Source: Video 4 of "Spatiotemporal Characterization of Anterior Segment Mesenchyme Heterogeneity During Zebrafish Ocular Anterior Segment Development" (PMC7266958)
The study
The authors follow periocular mesenchyme, a largely neural crest-derived population that helps form the front of the eye (the anterior segment). They use mRNA staining, GFP reporter lines, live imaging with cell tracking, and single-cell RNA sequencing in zebrafish embryos.

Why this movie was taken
It is one of five live recordings, one per reporter line. This one is Tg[lmx1b.1:GFP], with no other treatment described beyond PTU to block pigment and tricaine to anaesthetise. Green is GFP; because GFP persists, it marks cells that have at some point switched on the reporter, not necessarily cells expressing it now. The embryo is embedded laterally in agarose and imaged by confocal microscopy (20x) at 28°C, as 75 µm z-stacks with 3.5 µm steps. It is a single panel covering 24–48 hpf; stacks were taken every 10 min. The two frames seen show no clock, scale bar or orientation label.

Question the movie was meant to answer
Where are the lmx1b.1:GFP cells around the developing anterior segment, and how, if at all, do their positions and movements change over time?

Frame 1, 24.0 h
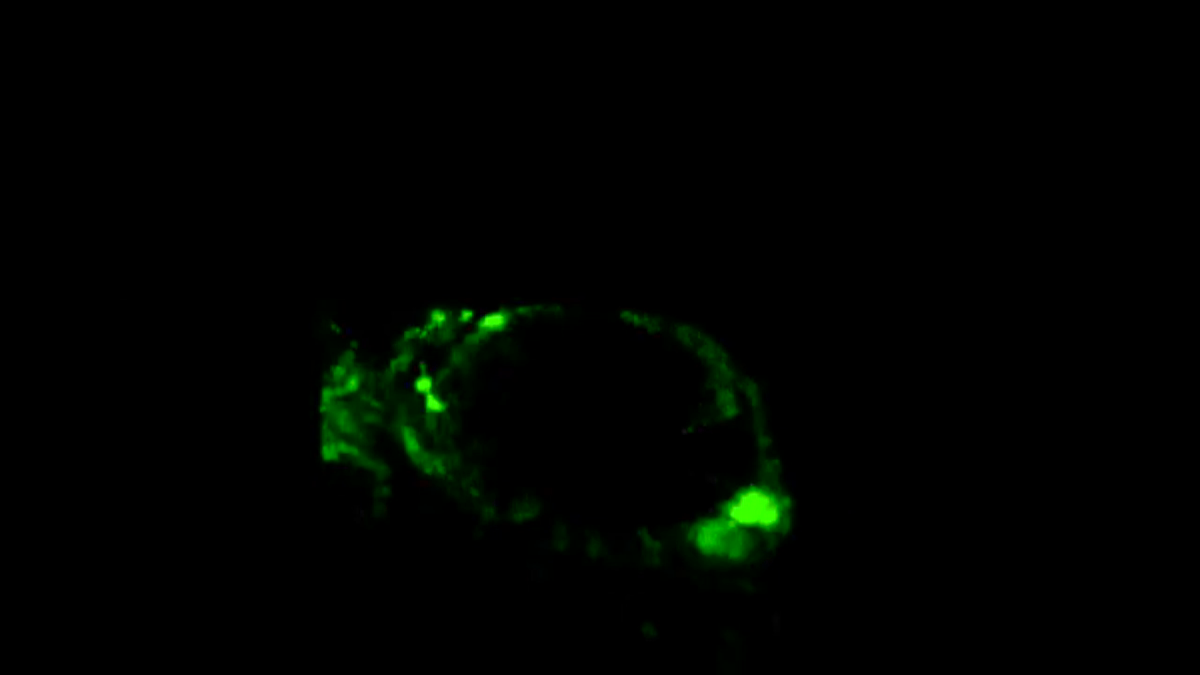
The periocular mesenchyme is gathering around the optic cup, supplying cells that will help build the cornea, iris and drainage tissue of the anterior segment. In this largely neural crest-derived population, Lmx1b is a LIM-homeodomain transcription factor; other work links it to neural crest migration and survival and to iris and ciliary body formation, and human LMX1B mutations carry a risk of glaucoma (PMC7785809). The recording asks where cells with a history of reporter activity sit, and whether they travel or hold position between 24 and 48 hpf.

At the start, lmx1b.1:GFP cells already form a broken ring around a GFP-negative interior, presumably the retina and lens. The ring is uneven. On one side, the cells form a loose, many-stranded network of elongated bodies, including two very bright cells close together, one with a short process that suggests motile mesenchyme. On the opposite side, GFP is concentrated in two compact masses, with thin strands following the eye margin above them. These may be dense mesenchyme or another reporter-positive tissue. In the companion Foxd3 and Sox10 recordings, which appear to share this view, labelled tissue extends from the network side back along the head, so the network is probably caudal (temporal) and the masses probably rostral and ventral. Few labelled cells lie over the centre, so colonisation of the eye's front surface appears limited. A single frame cannot reveal migration direction, and brightness reflects accumulated GFP as well as current promoter activity.

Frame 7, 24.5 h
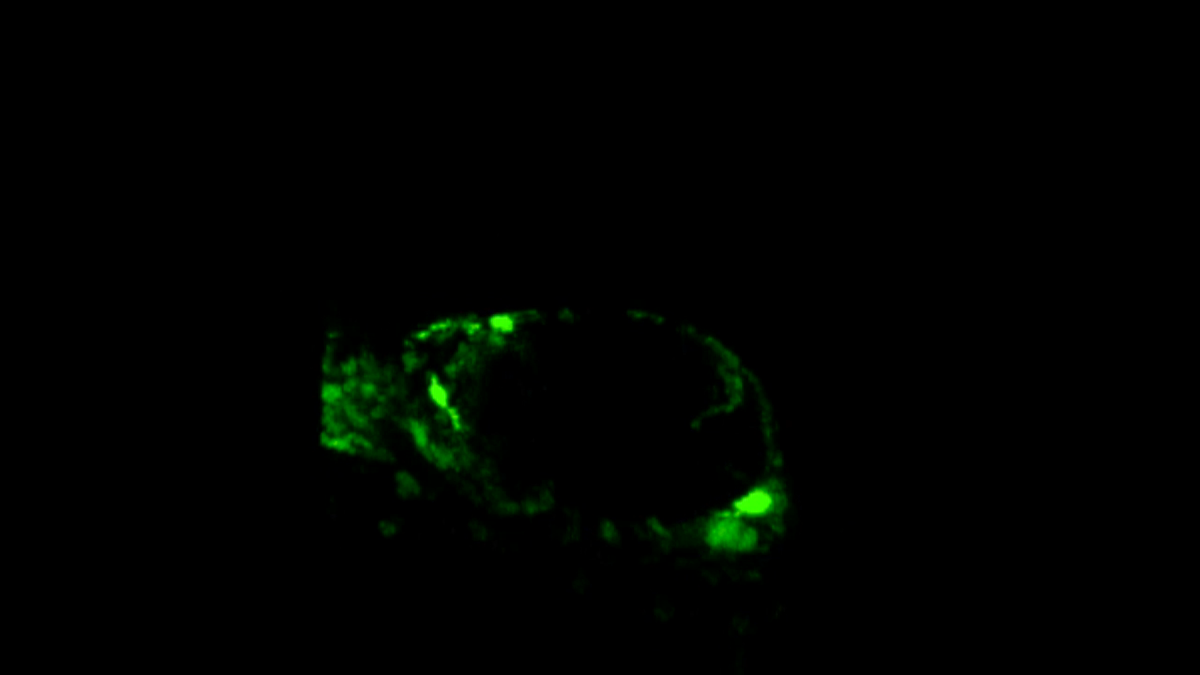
The mesenchyme is remodelling locally while its overall ring around the eye holds. The clearest change is in the bright pair beside the loose network: two compact bodies give way to a spindle-shaped body trailing a thin, beaded process obliquely along the eye margin. That shape fits a neural crest-derived cell elongating, probably by actin-driven protrusion, though two overlapping cells could look the same, so my earlier count of two is uncertain. Nearby, separate rounded cells now form a more continuous chain along the margin, as if aligning along its surface.

On the opposite side, a faint dotted extension has become a continuous thin strand reaching a short way over the GFP-negative interior, perhaps an early protrusion. The two compact masses stay together in the same corner, so they behave differently from the loose cells. The changes appear in one step just before 24.5 h, with slight drift of the whole eye, so I cannot give speeds or claim net migration inward.

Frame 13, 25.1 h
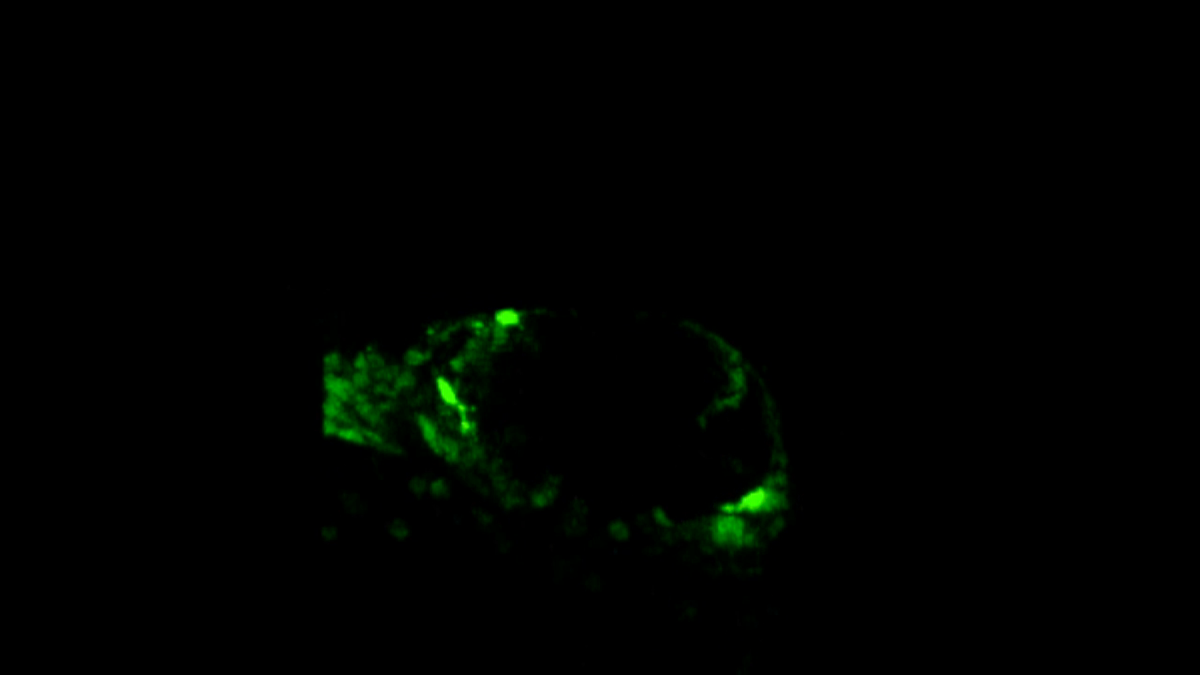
The mesenchyme keeps its ring around the eye while single cells extend and reshape their processes. Beside the loose network, the spindle-shaped cell stays elongated, and its process now ends in a small swelling with a short side spur. A process that persists while its tip changes fits a neural crest-derived cell probing its surroundings, probably by actin-driven protrusion, although its body has moved little beyond the drift of its neighbours.

The brighter of the two compact masses has narrowed and extended a tapered arm along the eye margin, so at least part of it is not a static clump. The strand over the GFP-negative interior keeps its form without advancing, which weakens my idea of an early inward protrusion.

Just outside the ring, one rounded body is replaced by two, which could be a division or two overlapping cells separating. The marginal chain I called more continuous is now fainter and patchier, perhaps because its cells shifted in depth, so that alignment was not stable.

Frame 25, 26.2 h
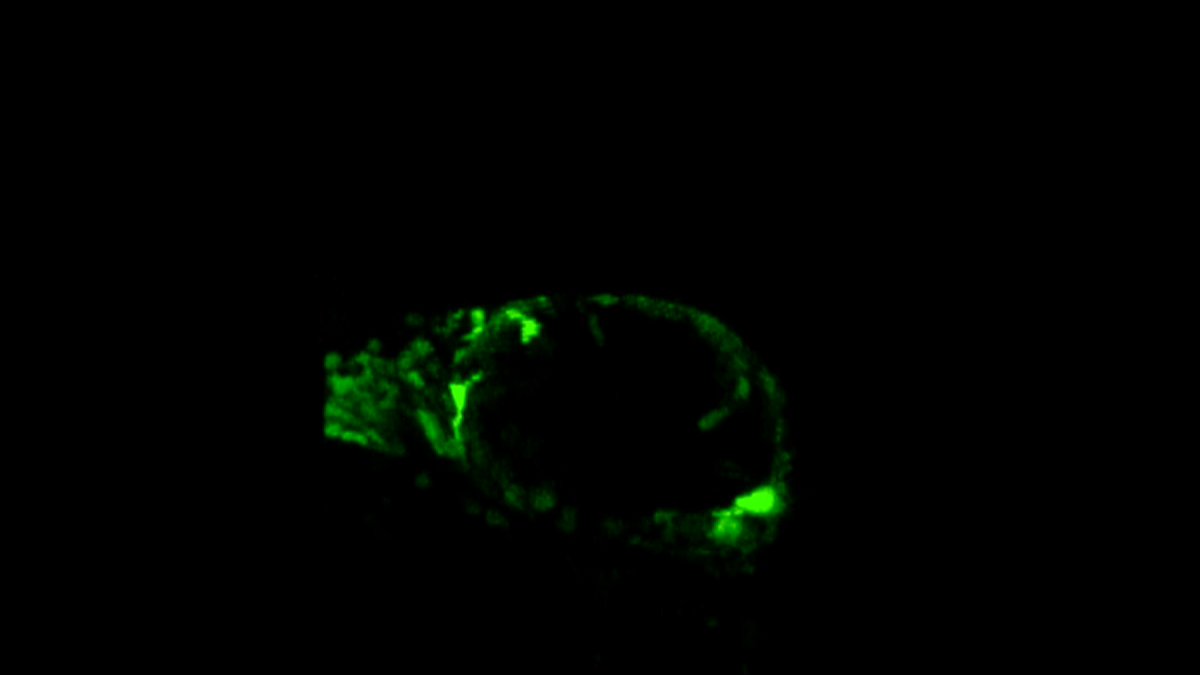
The reporter-positive mesenchyme now forms a nearly continuous rim around the eye. Labelled tissue lines much of the previously empty margin between the two sides, appearing by 25.6 h and strengthening by 26.2 h. Cells may be spreading along the optic cup or accumulating GFP, but so abrupt an appearance could also mean this margin tilted into the imaged depth.

Beside the loose network, the spindle-shaped cell broadens into a triangle, keeping one long process while extending a second from its other end toward the eye interior. Its body stays near the same place, so it is probably exploring, through actin-driven protrusion, more than travelling. The bright cell farther along the margin changes from a compact block to a hook bending inward.

The strand over the interior becomes a thicker rod whose tip barely advances, perhaps as cytoplasm or a cell body moves into it. The brighter compact mass enlarges but stays put. The paired bodies outside the ring are now one, weakening my division reading.

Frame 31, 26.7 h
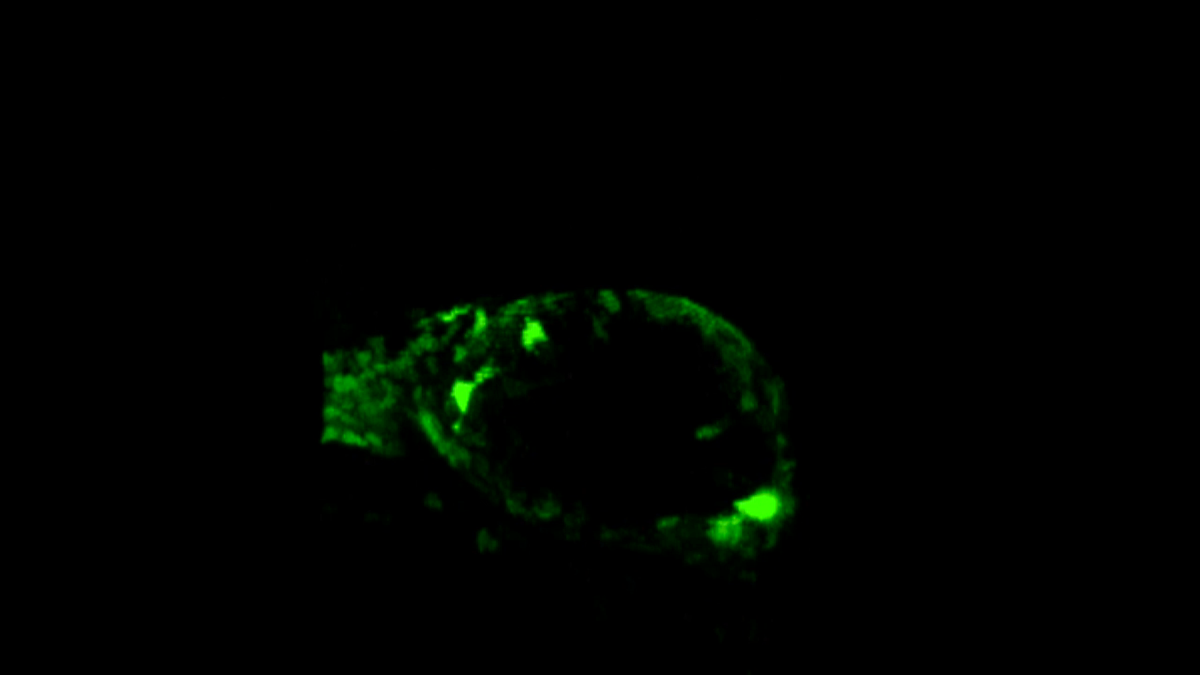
The mesenchyme keeps its ring while the brightest cell beside the loose network appears to reverse its dominant protrusion. Its long process along the eye margin has shrunk to a thin stub ending in a small swelling, while the opposite process, toward the eye interior, is thicker and longer. This fits repolarisation, probably with actin-driven growth at the new front and actomyosin contraction withdrawing the old process, though part of the old one may simply have left the imaged depth. The body has barely moved relative to its neighbours, so it may be preparing to migrate or still exploring.

The hooked cell farther along has lost its marginal arm and become compact, a second apparent retraction. On the opposite side, the rod is shorter and no longer visibly joined to the margin, while its inner tip stays put. This weakens my idea of cytoplasm flowing into it; it could be a separate cell. The labelled rim there remains and looks stronger, supporting real tissue, but tilt is still possible. The compact masses stay anchored.

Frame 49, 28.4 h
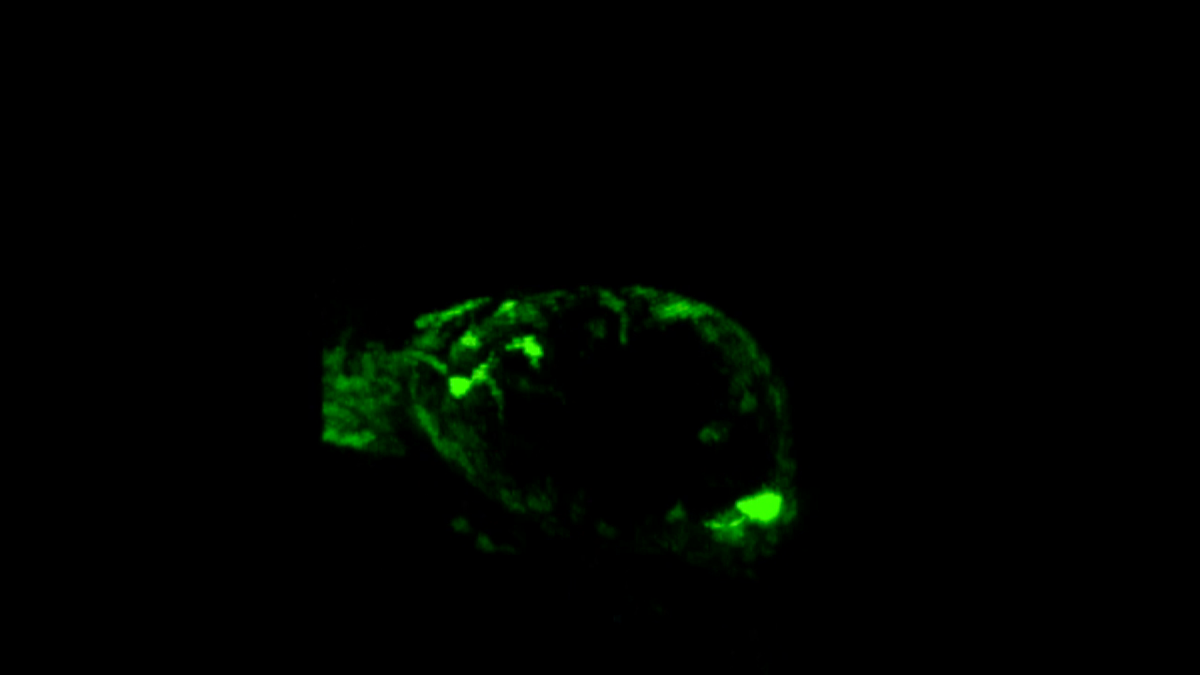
The bright mesenchymal cell beside the loose network completes its apparent repolarisation, withdrawing the marginal stub by 27.3 h while its opposite process lengthens and branches. By 28.4 h, one branch curves over the eye interior and the body has rounded, yet it has shifted only slightly, so the cell is still mostly exploring. The formerly hooked cell extends an arm back toward it. Their tips come close by 27.8 h, then part as this arm shortens. Neural crest cells elsewhere withdraw protrusions after contact; that could be happening here, but the projection cannot show that they touched.

Just outside the ring, one small rounded cell moves steadily toward a nearly stationary neighbour, the first likely net migration I can follow. In the outer part of the network, two bodies give way to one long strand, perhaps by elongation or overlap.

Across the eye, the rod becomes rounder in place, supporting a separate cell. The brighter mass stays anchored while its neighbour sends out a fine arm.

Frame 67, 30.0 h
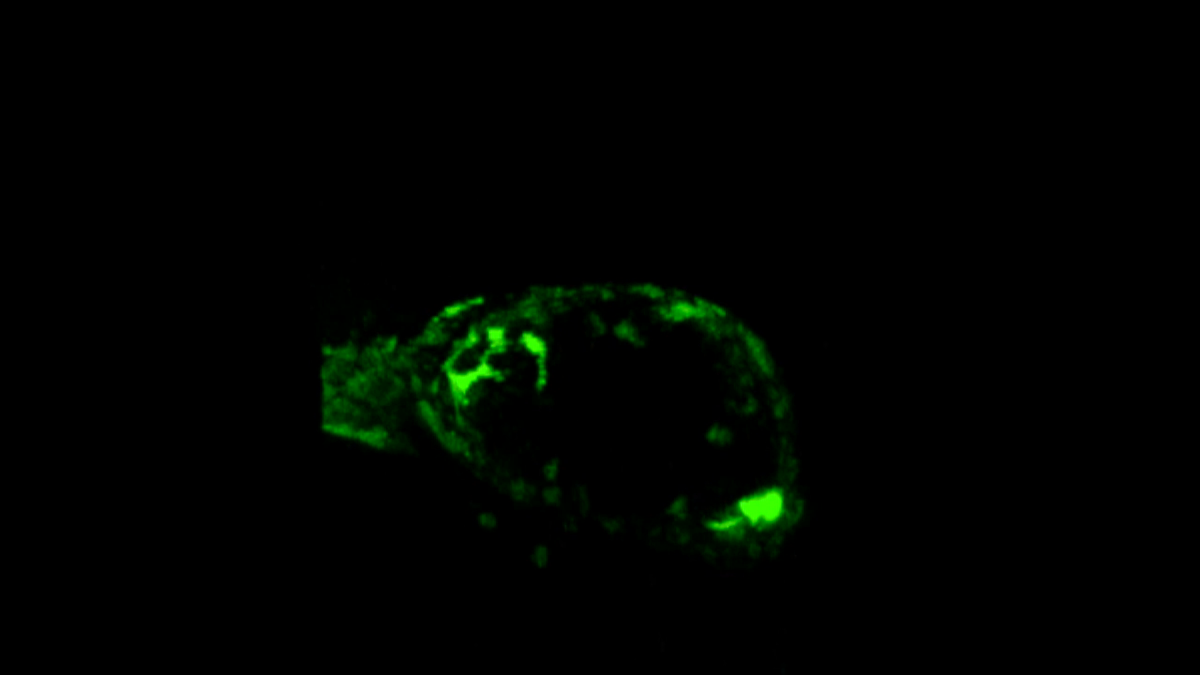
Reporter-positive mesenchyme now starts to move inward from its rim, the first sign here of cells entering the eye's front surface. One cell on the margin stretches inward by 28.9 h, lies as a strand reaching the hooked cell's arm by 29.5 h, then draws into a compact body farther in by 30.0 h. Extending first and bringing the body after fits mesenchymal crawling, probably actin protrusion followed by rear contraction. A second margin-attached strand likewise shortens into a body separated from the rim, though depth shifts could contribute.

The hooked cell withdraws its arm toward its neighbour and extends a long process over the eye interior. The neighbour instead loses its inward branch, becomes multipolar and stays put, so its apparent repolarisation did not commit it to migrate.

Outside the ring, both rounded cells travel steadily along the eye toward the compact-mass side, the leader pulling ahead. The neighbour I called nearly stationary is therefore migrating too. The brighter compact mass remains anchored.

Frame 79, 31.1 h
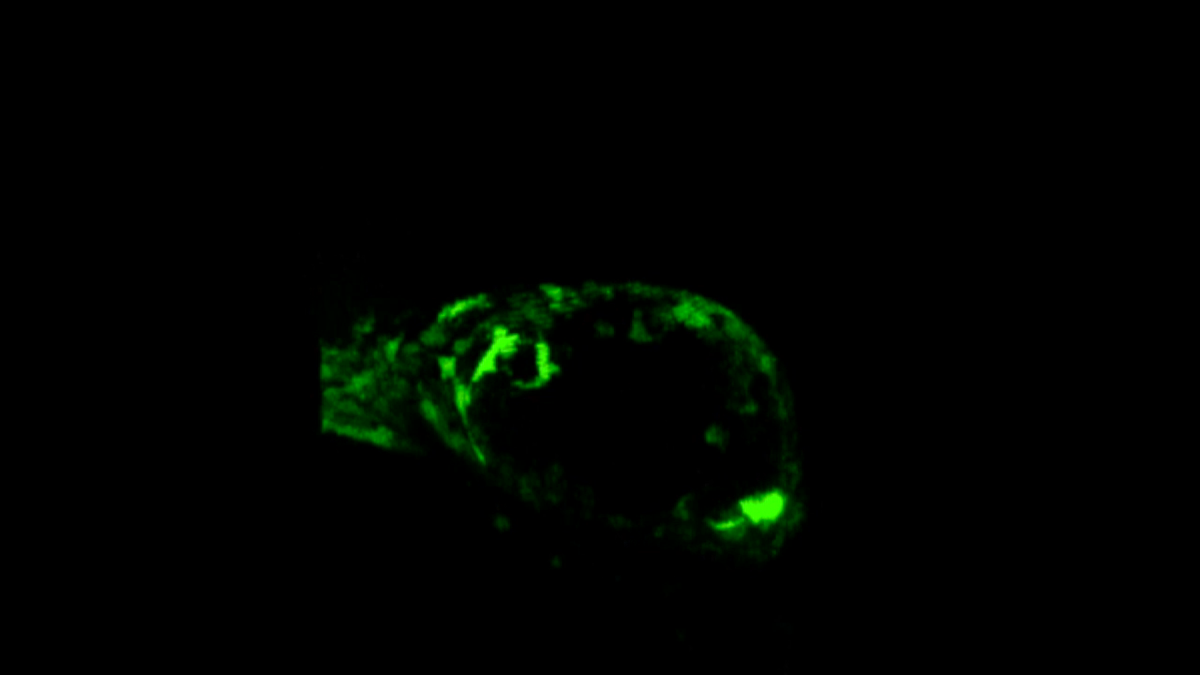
The reporter-positive mesenchyme beside the loose network separates into distinct cells, several of them now translocating. By 30.5 h the bright multipolar shape resolves into a thick rod and a spindle; by 31.1 h the rod has pulled away and joined, or overlaps, the compact body nearer the rim, while the spindle sends a long, thin process along the eye margin. With no rounding beforehand, overlapping cells parting is likelier than division. My single multipolar cell was therefore probably two, which undermines its repolarisation story.

The hooked cell moves its bulk inward into its earlier process, then curls a new arm back toward its neighbours. This is extension followed by body movement, probably actin protrusion with rear contraction.

Farther along the rim, a cell over the eye interior advances no deeper and regains a process toward the margin, so inward entry remains tentative. Outside the ring, both rounded cells keep travelling the same way at nearly constant spacing; the leader dims, perhaps leaving the imaged depth. The compact mass stays anchored.

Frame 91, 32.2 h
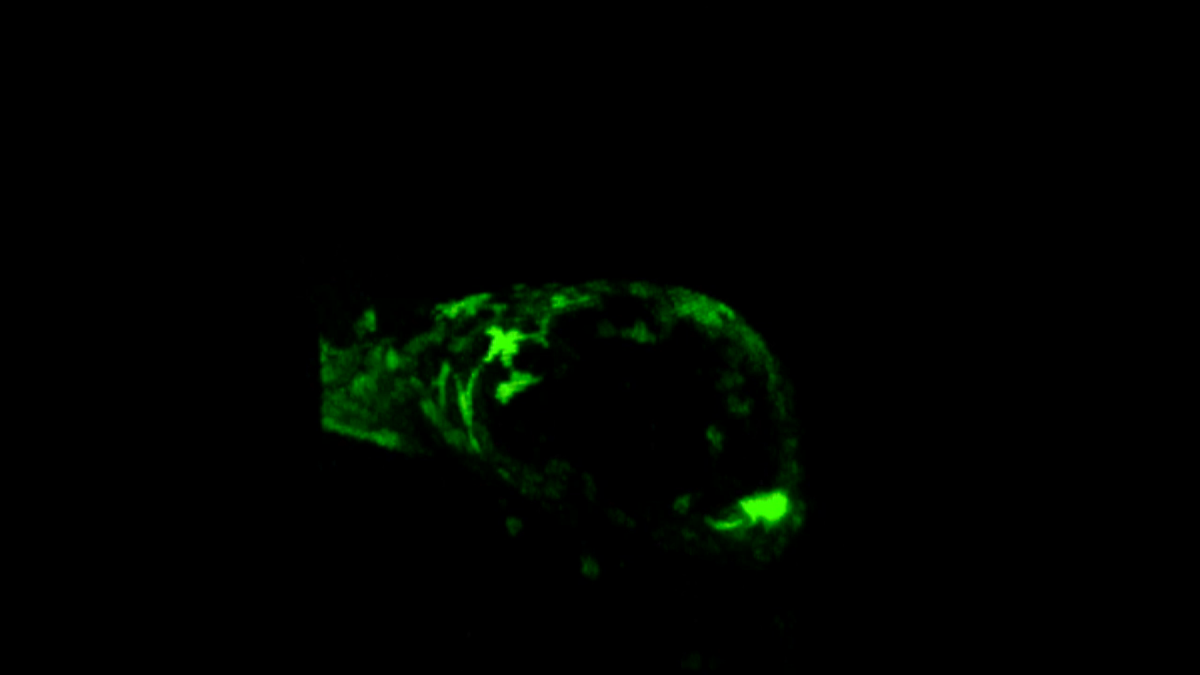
The reporter-positive mesenchyme beside the loose network is migrating by extending an arm and then moving the body into it. The hooked cell's curled arm thickens as the marginal end of the body shortens by 31.6 h. By 32.2 h its bulk lies where the arm was, with only a short point trailing. The cell has therefore turned back toward its neighbours over the eye interior, probably through actin-driven protrusion followed by actomyosin contraction.

The rod-shaped neighbour contracts into a star and sends a forked process toward the space the hooked cell left. A thin beaded strand still runs toward the spindle cell, although I cannot tell whether they touch. The spindle's marginal process shortens slightly, and a blocky cell beside it narrows into a strand.

Farther along the rim, the would-be entering cell loses its marginal process but still goes no deeper. Outside the ring, the leading rounded cell brightens and pulls farther ahead, so its earlier dimming was probably a temporary depth change and their spacing was not fixed. The compact mass stays anchored.

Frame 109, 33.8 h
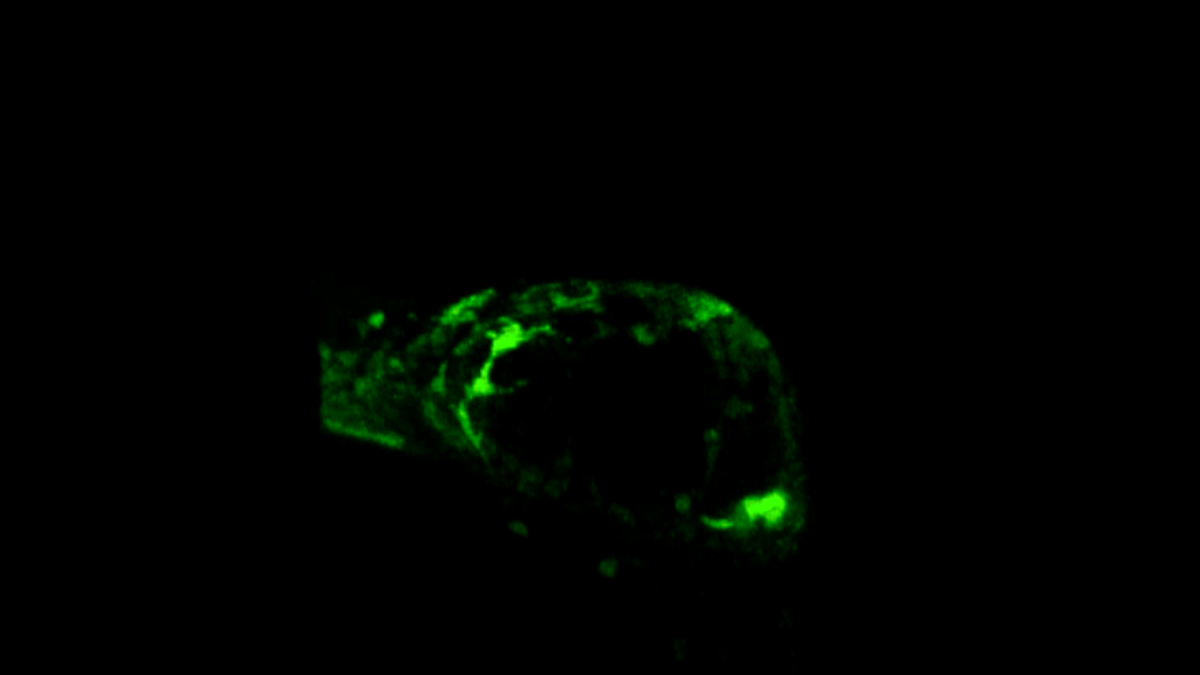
The hooked mesenchymal cell crawls back to the eye margin, so its inward move around 31 h was an excursion and not settlement on the front of the eye. By 32.7 h it has a small swelling on the marginal side, probably the tip of a new leading process. Its bulk then follows, reaching the strand between the star-shaped and spindle cells by 33.3 h. By 33.8 h the body is compact there, trailing a faint, beaded thread over the eye interior that looks like a retracting tail.

The star-shaped cell loses several points and becomes bipolar, with a thick arm running to the returning cell and its inward process retained. The signals join, but whether the cells truly touch is unresolved. The spindle cell's end nearest them shortens, perhaps a response to contact.

Across the eye, the rounded cell that came from the earlier rod now reshapes too: it grows a thin tail toward the ventral margin, becoming a slender strand by 33.8 h while its body hardly moves. Farther along the rim, the would-be entering cell stretches and recompacts without going deeper. Outside the ring, the leading rounded cell keeps pulling ahead while its follower creeps. The compact mass stays anchored.

